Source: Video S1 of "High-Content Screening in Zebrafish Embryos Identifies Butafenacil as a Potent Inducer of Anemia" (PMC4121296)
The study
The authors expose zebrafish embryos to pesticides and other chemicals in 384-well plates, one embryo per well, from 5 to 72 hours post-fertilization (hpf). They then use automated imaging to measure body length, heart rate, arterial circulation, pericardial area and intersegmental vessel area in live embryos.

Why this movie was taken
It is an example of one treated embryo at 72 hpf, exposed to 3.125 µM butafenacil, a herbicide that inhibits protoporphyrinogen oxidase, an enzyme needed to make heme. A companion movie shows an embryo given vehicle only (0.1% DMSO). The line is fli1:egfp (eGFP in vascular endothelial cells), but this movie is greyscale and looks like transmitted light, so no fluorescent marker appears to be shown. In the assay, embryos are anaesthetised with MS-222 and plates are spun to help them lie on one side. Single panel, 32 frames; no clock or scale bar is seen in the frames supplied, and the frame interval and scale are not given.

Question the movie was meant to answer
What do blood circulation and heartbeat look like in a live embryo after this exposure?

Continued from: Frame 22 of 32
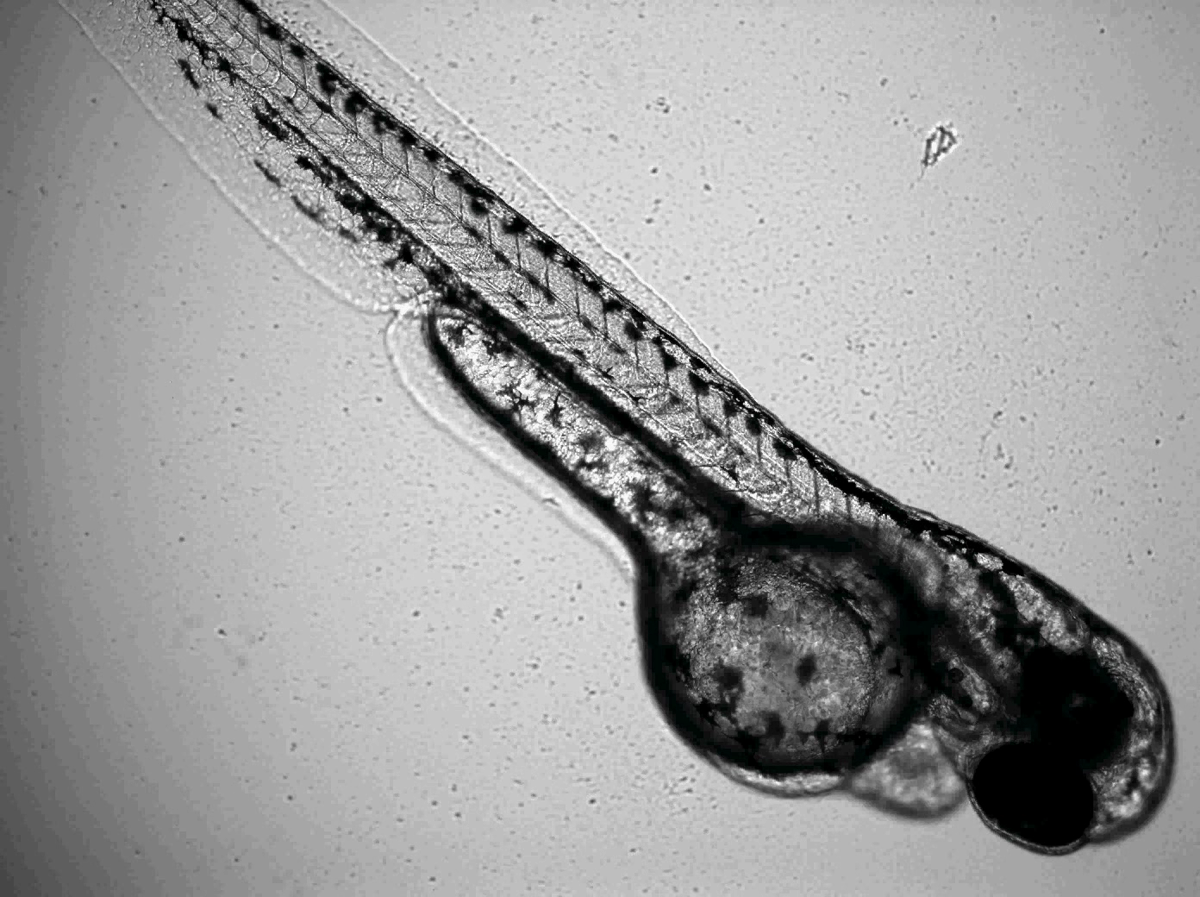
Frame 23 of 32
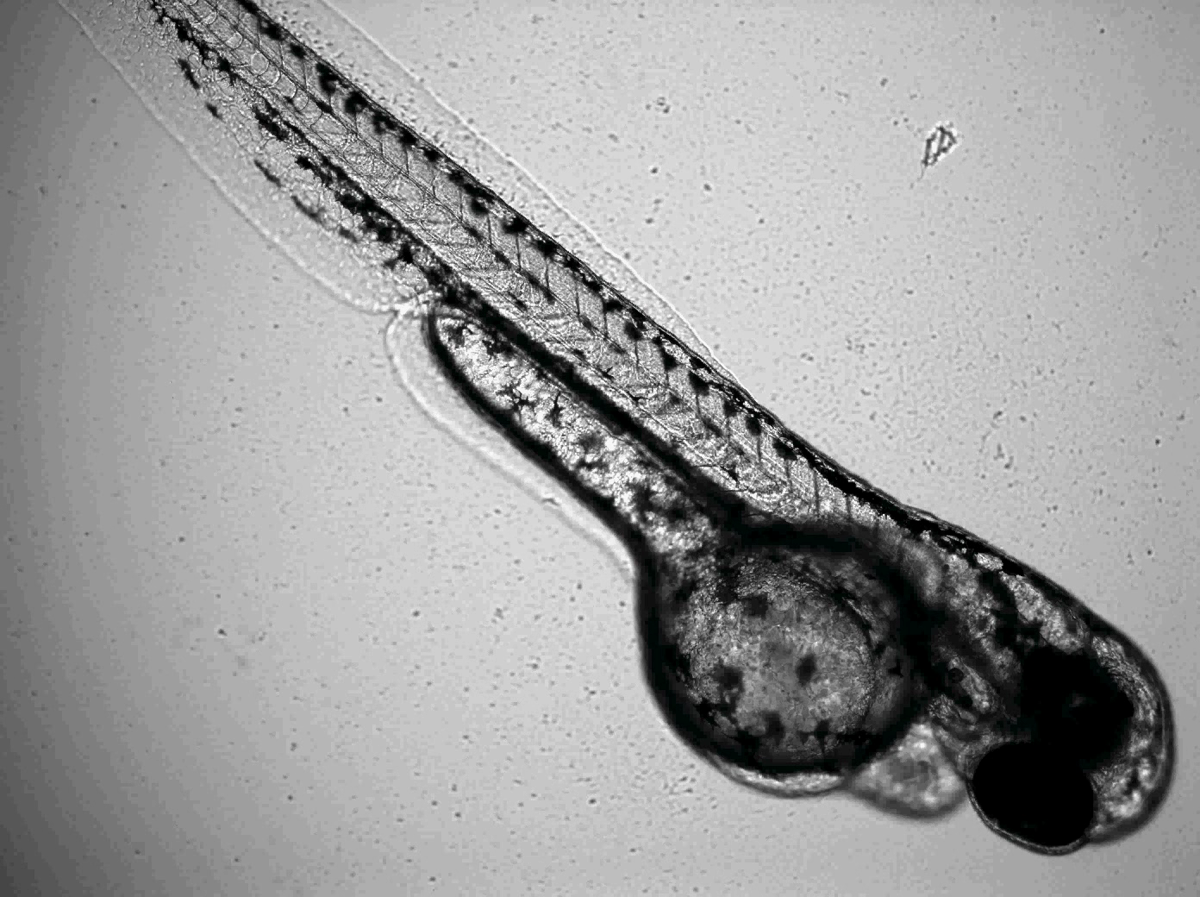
The heart has started its next contraction of the grey chamber, taking the same route as at frame 11, three cycles earlier. The broad grey zone draws into a darker, more sharply bounded patch on the yolk side, while bright spots strengthen toward the yolk–head junction and beside the eye.

A thin pale line separates this patch from a smaller grey area nearer the eye, as it also did at the same phase of earlier beats. It could be a wall or the boundary between two chambers, which would fit regions contracting in sequence, but a fold of one twisting wall would look similar.

The speckled tissue beside the junction has regained only a small part of its brightness and sharpness, so the disturbance mostly persists as the grey chamber begins to darken and is not confined to the broad phase.

Cells in the tail aorta still advance tailward, and about nine remain sharp, fewer than one frame earlier. The flow is probably beginning to accelerate as the ventricle starts to contract, although one interval cannot measure that directly.

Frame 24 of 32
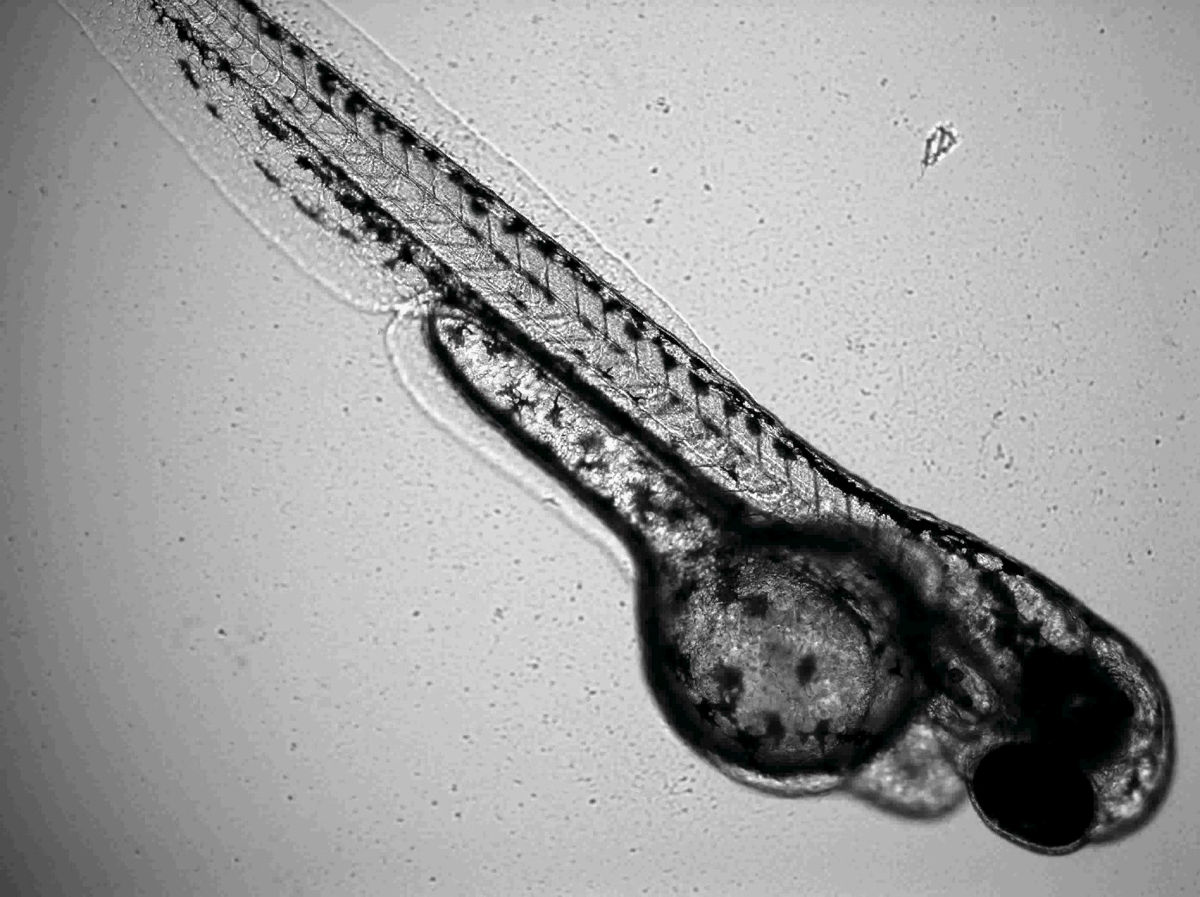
The heart completes its sixth contraction of the grey chamber, and the compact phase returns four frames after frame 20, so pacemaking shows no pause or visible drift across the beats sampled. The darker patch on the yolk side shrinks to a small core and a paler grey zone reopens above it toward the yolk-head junction, which still fits the neighbouring chamber filling as this one empties.

The thin pale line of frame 23 is gone, as in earlier compact phases. A wall between two chambers should persist through the beat unless it moves out of focus, so a transient fold or light bent by a curved wall is at least as likely.

The grey chamber spends about two frames shrinking and two expanding, which is too coarse to tell whether contraction is abnormally slow. The speckled tissue brightens and sharpens fully only now, at the compact phase.

Sharp cells in the tail aorta fall to about four, and few stand out in the caudal vein. This is the beat's fast phase, so the fall is better explained by cells smearing in the pulse than by cells leaving the circulation.

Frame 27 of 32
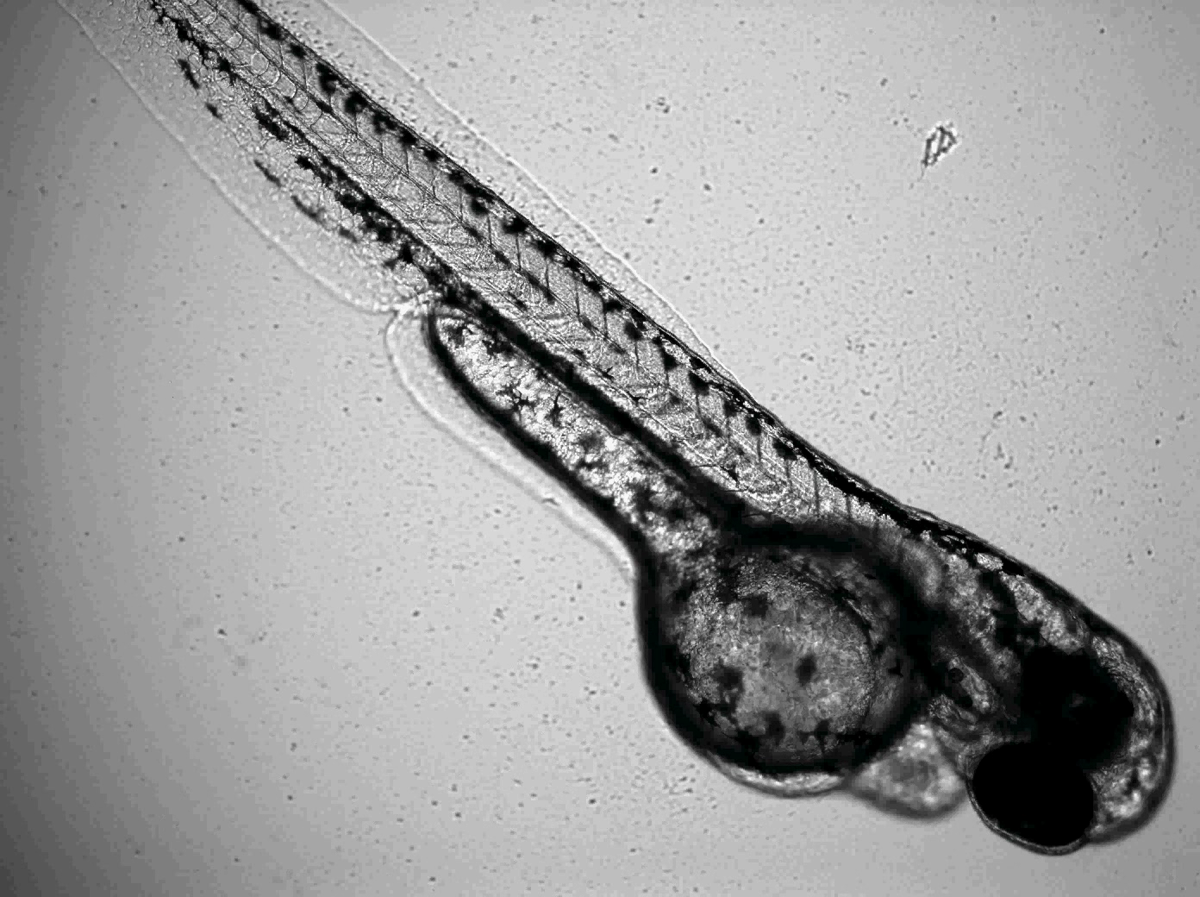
The heart runs through most of another cycle and enters its seventh recorded contraction of the grey chamber. From the compact core it lengthens toward the yolk–head junction, broadens, then draws into a darker patch on the yolk side, again taking different routes out and back. Even these brief in-between shapes recur every fourth frame, so beat-to-beat timing has drifted by less than about one frame overall, consistent with a stable pacemaker, or with a faster rhythm aliased by sampling.

The thin pale line between the yolk-side patch and the smaller grey area near the eye has returned at the same phase as in frame 23. It is a repeatable feature, probably a chamber boundary or wall fold that enters view as contraction begins, though it doesn't identify atrium or ventricle.

Through this cycle about ten separate cells are visible in the tail aorta, and the caudal vein shows a growing file of them. Two or three cells also pass through vessels near the dorsal edge of the tail. Flow therefore reaches veins and a few thin vessels as well as the aorta, although most intersegmental vessels show no passing cells.

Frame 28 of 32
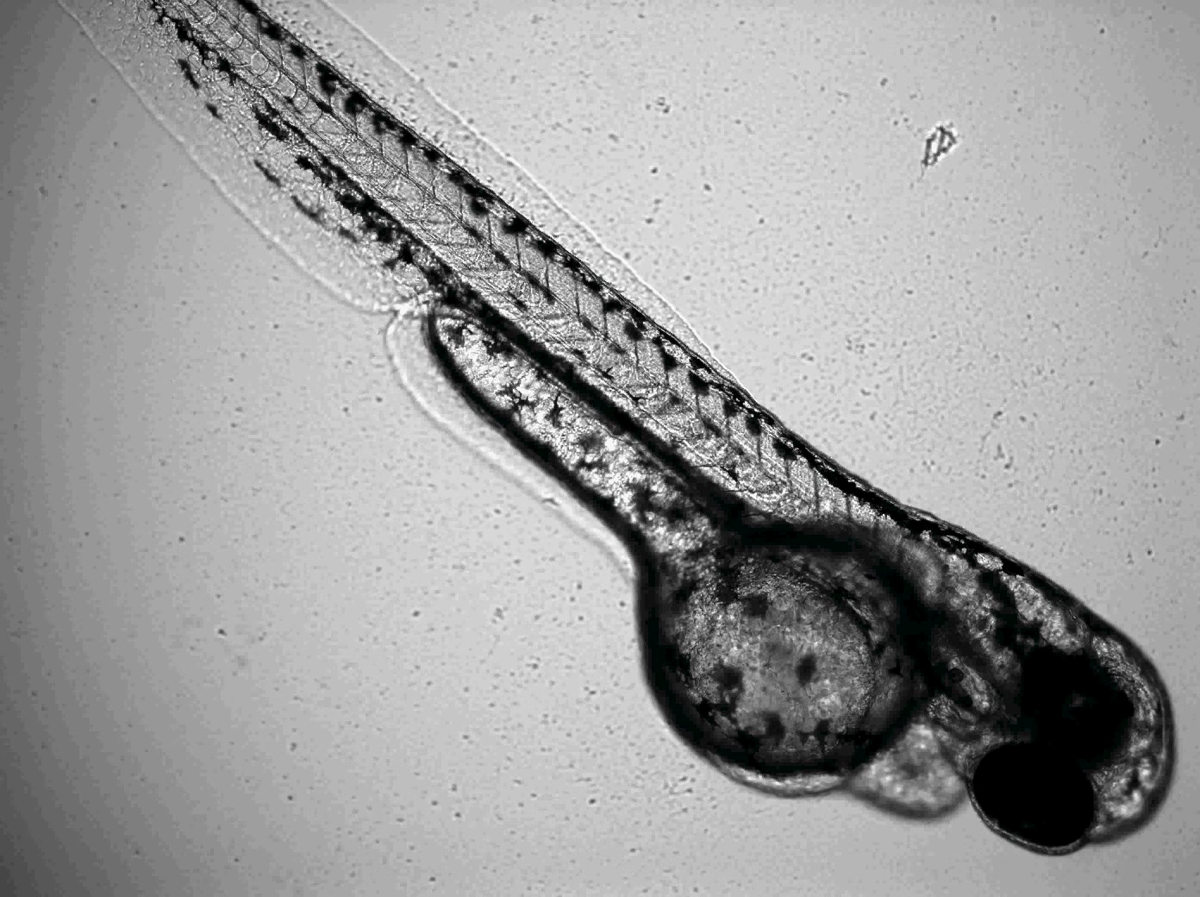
The heart completes its seventh recorded contraction of the grey chamber, with the compact phase returning four frames after frame 24, so the myocardium still shows no missed beat or obvious weakening. The yolk-side patch shrinks to a small core, and a paler grey zone reopens above it toward the yolk–head junction, where the neighbouring chamber is probably filling.

The smaller grey area near the eye fades along with the yolk-side patch, and the pale line between them disappears. Atrium and ventricle should alternate, so their shrinking together argues against my frame 27 reading of the line as a boundary between chambers. A fold, or the lumen between two walls of one contracting chamber, fits better, though movement through focus could blur both at once.

As the chamber shrinks, sharp cells in the tail aorta drop from about ten to four, and several in the caudal vein appear drawn out into short streaks. Streaking suggests that the pulse also reaches the venous side, so each stroke still moves blood right round the tail.

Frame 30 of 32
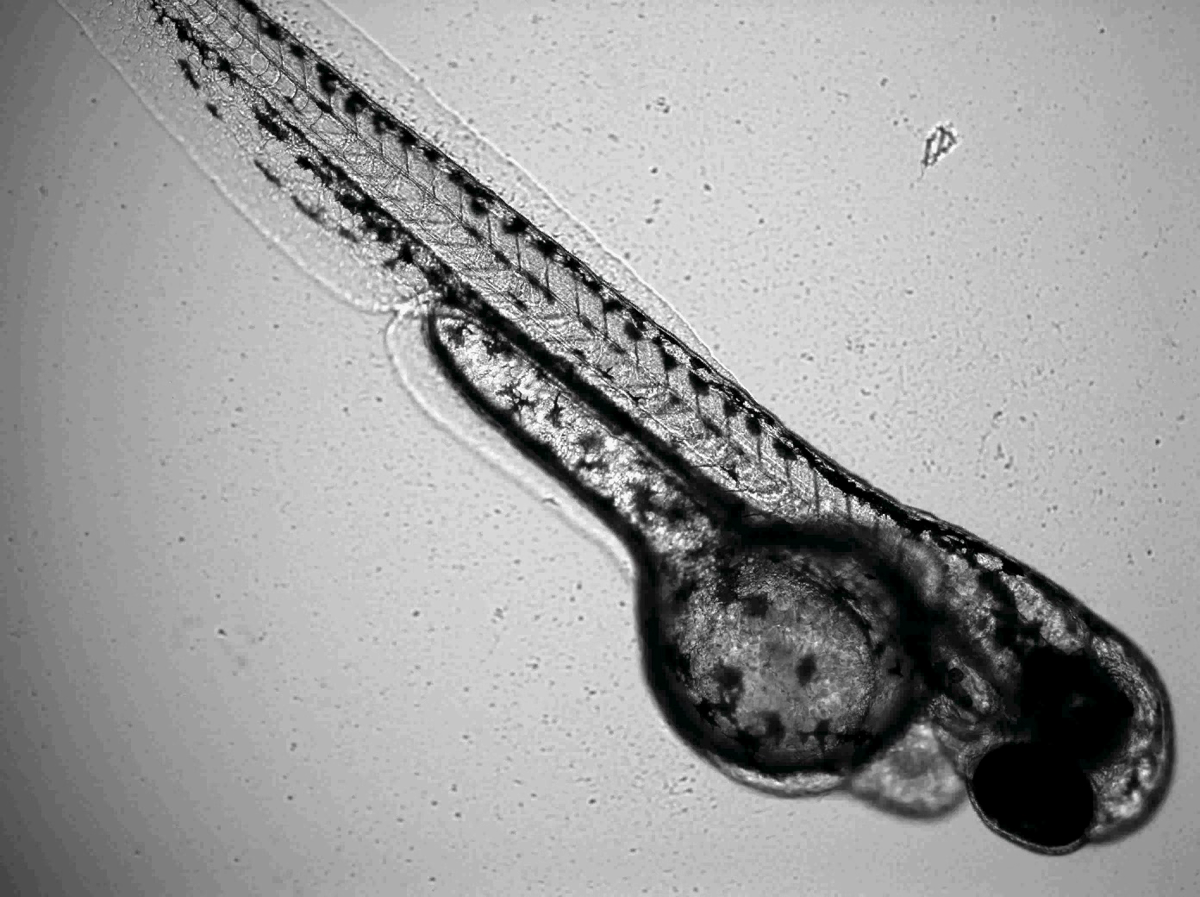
The heart expands its grey chamber for the eighth time: the compact core first loosens into an elongated zone, then becomes a broad oval while the area beneath the yolk-head junction brightens. The speckled tissue beside the junction dims again in this phase. This continues the four-frame spacing.

A chamber that keeps re-expanding must take in fluid, and the venous strip on the ventral yolk supplies it, because its cell grains keep rearranging on the way to the heart. Some blood could still slosh back through an incompletely closing valve, so a regular beat remains a poor measure of output.

As the chamber fills, about fourteen cells are sharp in the tail aorta and a similar number form a file along the caudal vein. In other work, zebrafish lacking the heme enzymes Alas2 or Alad are short of haemoglobin yet have normal numbers of circulating red cells (PMC10281259). Pale but circulating cells would therefore be expected under butafenacil too. This movie shows that cells circulate, but their tone here cannot measure their haemoglobin.

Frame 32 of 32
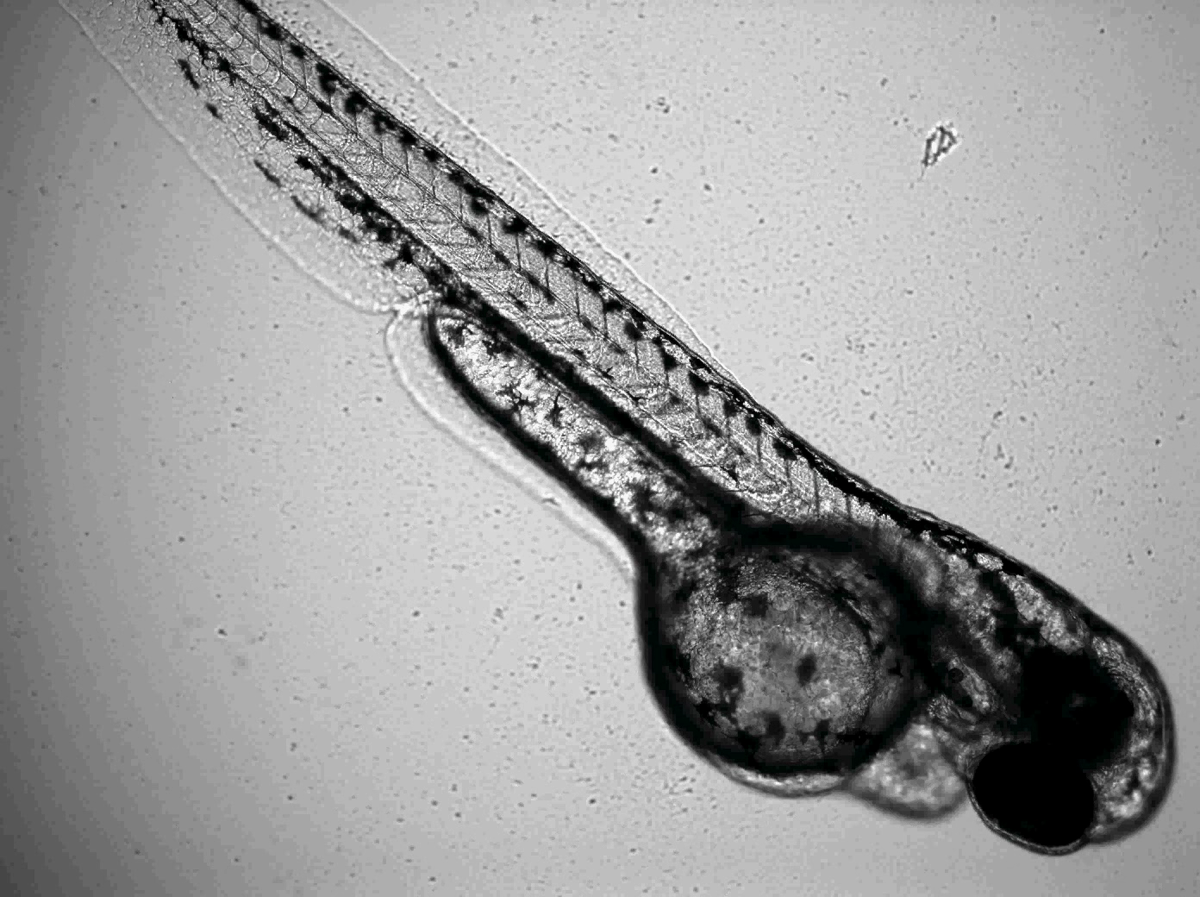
The heart completes its eighth recorded contraction of the grey chamber, so rhythmic pumping lasts to the end of the movie despite the heme block. The broad oval draws into a darker patch, then shrinks to a small core while a paler grey zone reopens toward the yolk–head junction. The speckled tissue there sharpens again. No beat visibly fails or weakens, though the clip samples only about eight beats and undersampling remains possible.

The aorta again loses most of its sharp cells at the compact phase, leaving about four, while the caudal vein keeps a file of separate cells. A single slow cell there has crept about four cell widths headward during the whole clip, whereas aortic cells cover three in one frame between strokes.

Taken together, the movie shows a beating heart that still circulates blood cells. The cells look sparse: in the vehicle embryo, the aorta is more densely filled and cells pass through many intersegmental and dorsal vessels. Blocked heme synthesis would be expected to leave the remaining cells poor in haemoglobin, perhaps with fewer surviving, while cardiomyocytes keep enough heme and oxygen to beat. Neither haemoglobin nor cell survival was measured here.

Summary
The zebrafish heart is a two-chambered pump driven by pacemaker cells and calcium-triggered actin–myosin contraction, and it normally sends red cells through the trunk and back across the yolk. Butafenacil blocks heme synthesis, so red cells should lack haemoglobin, while the myocardium needs only enough heme for its mitochondria. The embryo has a straight trunk, regular muscle segments and pigmented eyes.

The heart changes shape rhythmically throughout. Its grey central region is broad near frames 2, 6, 10, 14, 18, 22, 26 and 30, and compact near frames 4, 8, 12, 16, 20, 24, 28 and 32, giving about eight apparent beats of four frames each. It passes through an elongated form while expanding (frames 17 and 21) and a darker, confined patch while shrinking (frames 11, 23 and 27). No beat visibly fails. Blood cells also circulate: separate cells move tailward in the dorsal aorta, others occupy the caudal vein, and grains stream along the venous strip on the ventral yolk. Aortic cells are sharp and slower at the elongated and broad phases and mostly smeared at the compact phase. The grey chamber is therefore probably the ventricle, compact when it ejects. Real times are unknown because no frame interval is given.

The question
The heartbeat is regular, within a nearly fixed pericardial outline. The vehicle embryo's heart repeats about every three frames. If both movies share one frame interval and neither is aliased, the treated heart beats about a quarter more slowly, but this compares single anaesthetised embryos.

Circulation is present but looks reduced. About 10 to 15 separate cells are visible along the tail aorta at the slower phases (frames 10, 14, 18, 22 and 30), moving roughly three cell widths per frame. In the vehicle embryo the trunk and tail vessels hold about twice as many separable cells per length, and probably more because crowded cells merge. Cells there also pass through many intersegmental and dorsal vessels, whereas the treated dorsal vessel carries about one-tenth as many. This fits fewer circulating cells or weaker perfusion of thin vessels. Orientation and focus differ, however, and transmitted light cannot tell haemoglobin-poor cells from normal ones. One embryo of each kind cannot establish butafenacil as the cause.

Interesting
First, the heart expands and shrinks through different shapes (frames 17 and 21 versus 11, 23 and 27), and the aortic pulse falls at the compact phase. Regions contracting in sequence, atrium before ventricle, would explain both, but twisting through focus could contribute. Confidence is high for the pattern and moderate for the ventricle; fast imaging of myl7:GFP hearts or calcium mapping would decide.

Second, speckled tissue at the yolk–head junction dims and softens in the broad phase (frames 10, 14, 18, 22 and 30), stays mostly dim as the grey region darkens (frame 23), and recovers at the compact phase (frames 24 and 32). It does not measurably stretch, so a slight pull and bent light are both possible. Confidence is high for the timing and low for the cause; tracking it against labelled chambers would help.

Third, steady beating with sparse circulating cells suggests that maternal or residual heme supports mitochondria while the blood suffers. This is a guess. In other work, zebrafish lacking Alas2 or Alad are short of haemoglobin but have normal numbers of circulating red cells (PMC10281259), so a real loss of cells here would need more than pale blood, such as porphyrin damage, lysis or retention in the tail. o-Dianisidine staining, gata1:dsRed cell counts and heme rescue would separate these, and tracer angiography would show whether cell-free vessels still carry plasma.

